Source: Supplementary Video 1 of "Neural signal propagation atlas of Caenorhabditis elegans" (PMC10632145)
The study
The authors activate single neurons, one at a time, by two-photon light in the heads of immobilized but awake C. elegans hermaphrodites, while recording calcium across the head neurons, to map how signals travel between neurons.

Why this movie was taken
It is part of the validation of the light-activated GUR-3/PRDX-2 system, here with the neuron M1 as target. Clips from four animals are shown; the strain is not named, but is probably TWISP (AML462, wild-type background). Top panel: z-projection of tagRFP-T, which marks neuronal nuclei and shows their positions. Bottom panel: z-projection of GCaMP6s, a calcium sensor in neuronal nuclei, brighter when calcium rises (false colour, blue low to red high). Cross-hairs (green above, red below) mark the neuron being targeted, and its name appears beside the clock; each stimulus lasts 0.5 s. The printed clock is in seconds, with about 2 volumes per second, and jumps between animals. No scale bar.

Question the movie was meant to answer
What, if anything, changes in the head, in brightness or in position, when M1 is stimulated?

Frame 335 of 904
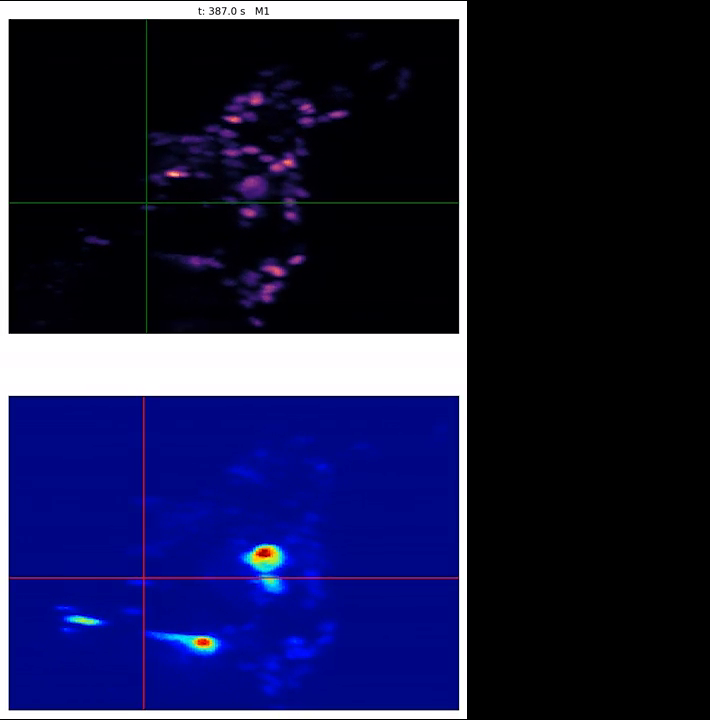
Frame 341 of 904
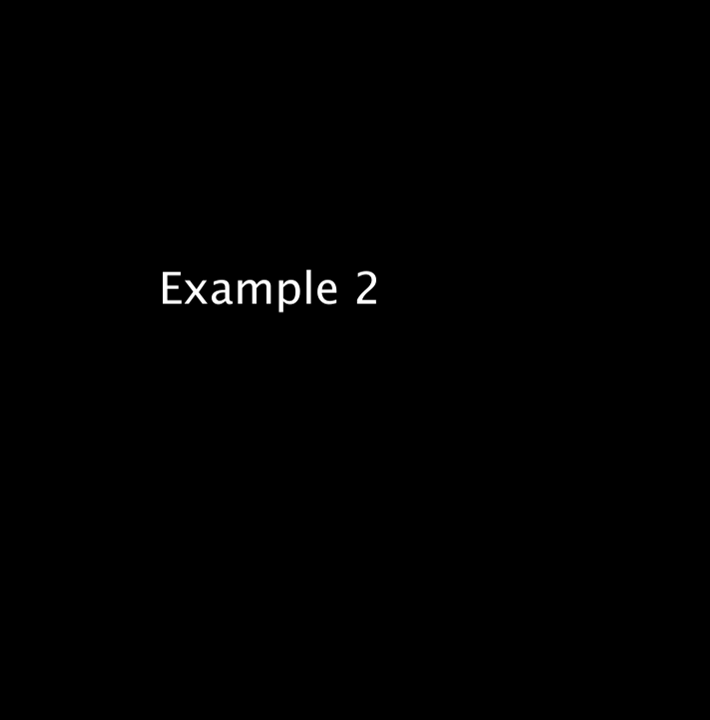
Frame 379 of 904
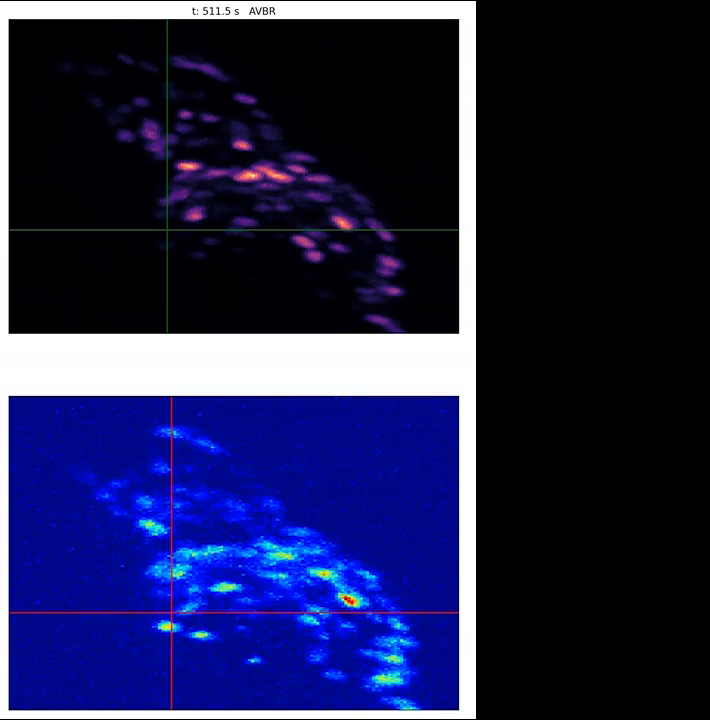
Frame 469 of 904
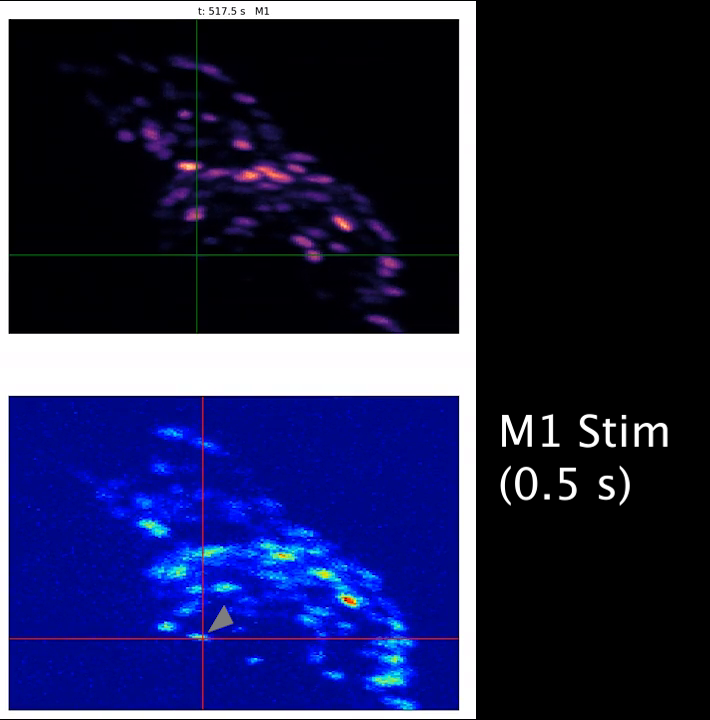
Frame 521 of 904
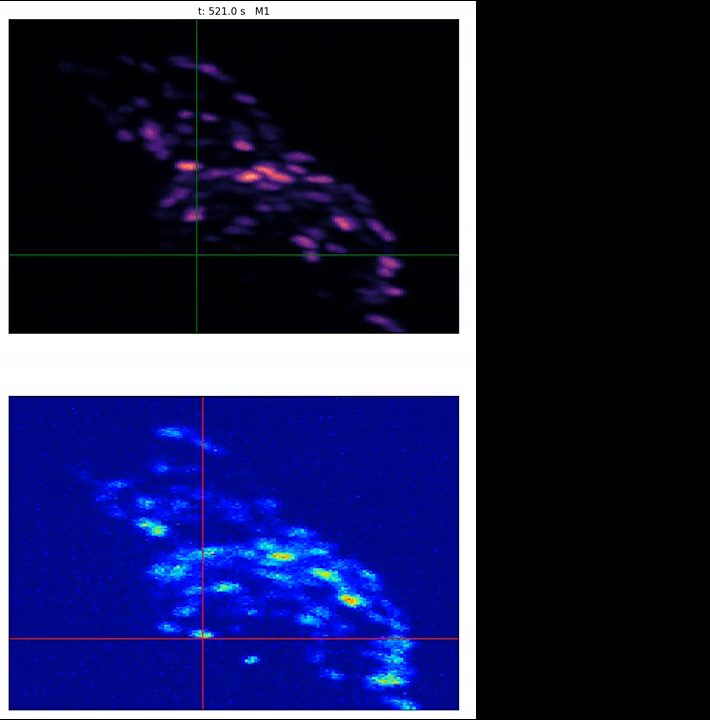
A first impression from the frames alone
A second cell near M1 brightens late after M1 stimulation in the second animal. Seen: this spot is dim from 511.5 s to about 519 s, then is among the brighter spots at 520.5 s and still visibly bright at 521.0 s. M1's own nucleus shows no detectable rise in this animal. It lies in a sparse region near M1 that could be pharynx. Inference: a neuron recruited by M1, or one excited by the contraction itself (proprioceptive feedback), would brighten late like this. The main alternative is that the contraction, which is strongest nearby, moved the cell in depth and changed how it is sampled. The notes reported no sustained rise elsewhere, so this spot should be measured.

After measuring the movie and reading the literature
A late flash that was probably cell movement
One small cell near the stimulated worm neuron M1 looks about twice as bright four seconds later, but its calcium-independent red marker brightens in the same two images, so the flash is more likely a change in how the moving cell was imaged than a burst of activity.

M1 is a motor neuron of the worm's pharynx, the muscular pump of the foregut, and stimulating it makes the pharynx contract. In the second animal the first reader saw an isolated nucleus near M1 brighten about four seconds later and wondered whether M1, or the contraction, had recruited a second neuron. What can be counted is small: one cell, one trial, two volumes. Depth, cell identity and repeat trials cannot be tested in this movie.

The brightening is there. GCaMP6s at the spot reaches 2.2 times its usual value at 520.5 s and 1.9 times at 521.0 s, compared with volumes of the same parity, the largest rise of 36 measurable nuclei. But the spot was not steadily dim: it flickers on alternate volumes from the start, more than any other nucleus measured, and an earlier odd volume came close to the level at 521.0 s. This suggests a small cell caught unevenly by the focal scan.

The decisive check is tagRFP, which does not report calcium. The cell has a faint red nucleus, and red is highest in exactly the same two volumes, whichever box is used. Of 49 red nuclei this is the only one that rises in both. Green and red also co-vary through the rest of the clip (r = 0.56). Green leaking into red is unlikely, because the stimulus streak brightens green strongly with no rise in red.

So the best reading is that the cell was sampled differently while the pharynx was moving. The contracting pair shifts by up to 11 pixels while the rest of the head stays still.

Three results limit this. Sideways movement peaks earlier than the flash, so a depth shift is inferred. Flicker and late rise are only weakly related across nuclei (rho = 0.22, p = 0.20). And the red signal is only a few display levels above black: if some was clipped, the green/red ratio at 520.5 s becomes the highest of its class. A smaller real calcium rise on top of movement therefore stays possible, at about 12%.

The paper uses the video only to show contraction and notes that contraction deforms the brain. Its atlas already shows a few average responses of pharyngeal neurons to M1, so even a real response would be of a known kind. Movement that brightens both channels together is well described. The finding is most likely an artefact and scores low.

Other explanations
1. Movement plus a smaller real calcium rise, about 12%. For: green excess at 520.5 s, larger if red is clipped. Against: with no clipping, green and red agree at 521.0 s.
2. Real response to M1 without movement, about 6%. For: largest green rise of 36 nuclei; the atlas itself shows a few strong responses to M1 among pharyngeal neurons. Against: it does not explain the red rise; a fall from 118 to 71 in 0.5 s is quicker than GCaMP6s decay (established knowledge), though parity flicker can explain that.
3. Feedback from the contraction, about 3%. For: follows contraction onset. Against: as rival 2; nothing here separates the two.
4. Spontaneous activity, about 4%. Against: as rival 2.
5. Green leak into red making a real rise look like movement, about 3%. Against: streak control, with the clipping caveat.
6. Display rescaling, duplicated or spliced frames: excluded by stable nuclei and the volume clock.
7. Off-target two-photon light: unlikely; 4 um off target gave no response in the paper, and it would not raise tagRFP.

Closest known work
PMC9518861 (opened by passages), the nearest: movement changes GCaMP and RFP together and GCaMP alone mimics activity; differs in freely moving worms, here a pharyngeal contraction in an immobilised one. Nothing of substance is left as new. PMC10632145 (opened), source: says contraction deforms the brain and plots average responses to M1. PMC8331187 (opened by passages): M1 drives pharyngeal muscle contraction and spitting, I2 and I4 act upstream of M1; passages read report no neuron recruited after M1. PMC3815062 (opened by passages): M1 soma in the terminal bulb. PMC8989417 (opened by passages): nothing relevant found. PMC11228852, TWISP strain (search result only).

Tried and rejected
Lateral shift as a sufficient cause: rejected, it peaks at 519.0 s. Head-wide flicker-rise link: rho = 0.22, p = 0.20, not claimed. Other nuclei sharing the spot's fluctuations: none convincing. Compression flicker in red: rejected, constant within each volume. Unchanged ratio as proof: downgraded, it depends on the red black level. Left neighbour as a leak test: discarded, the AVBR crosshair is close. Animals 1, 3, 4: most large rises were crosshair colours. Six literature searches.

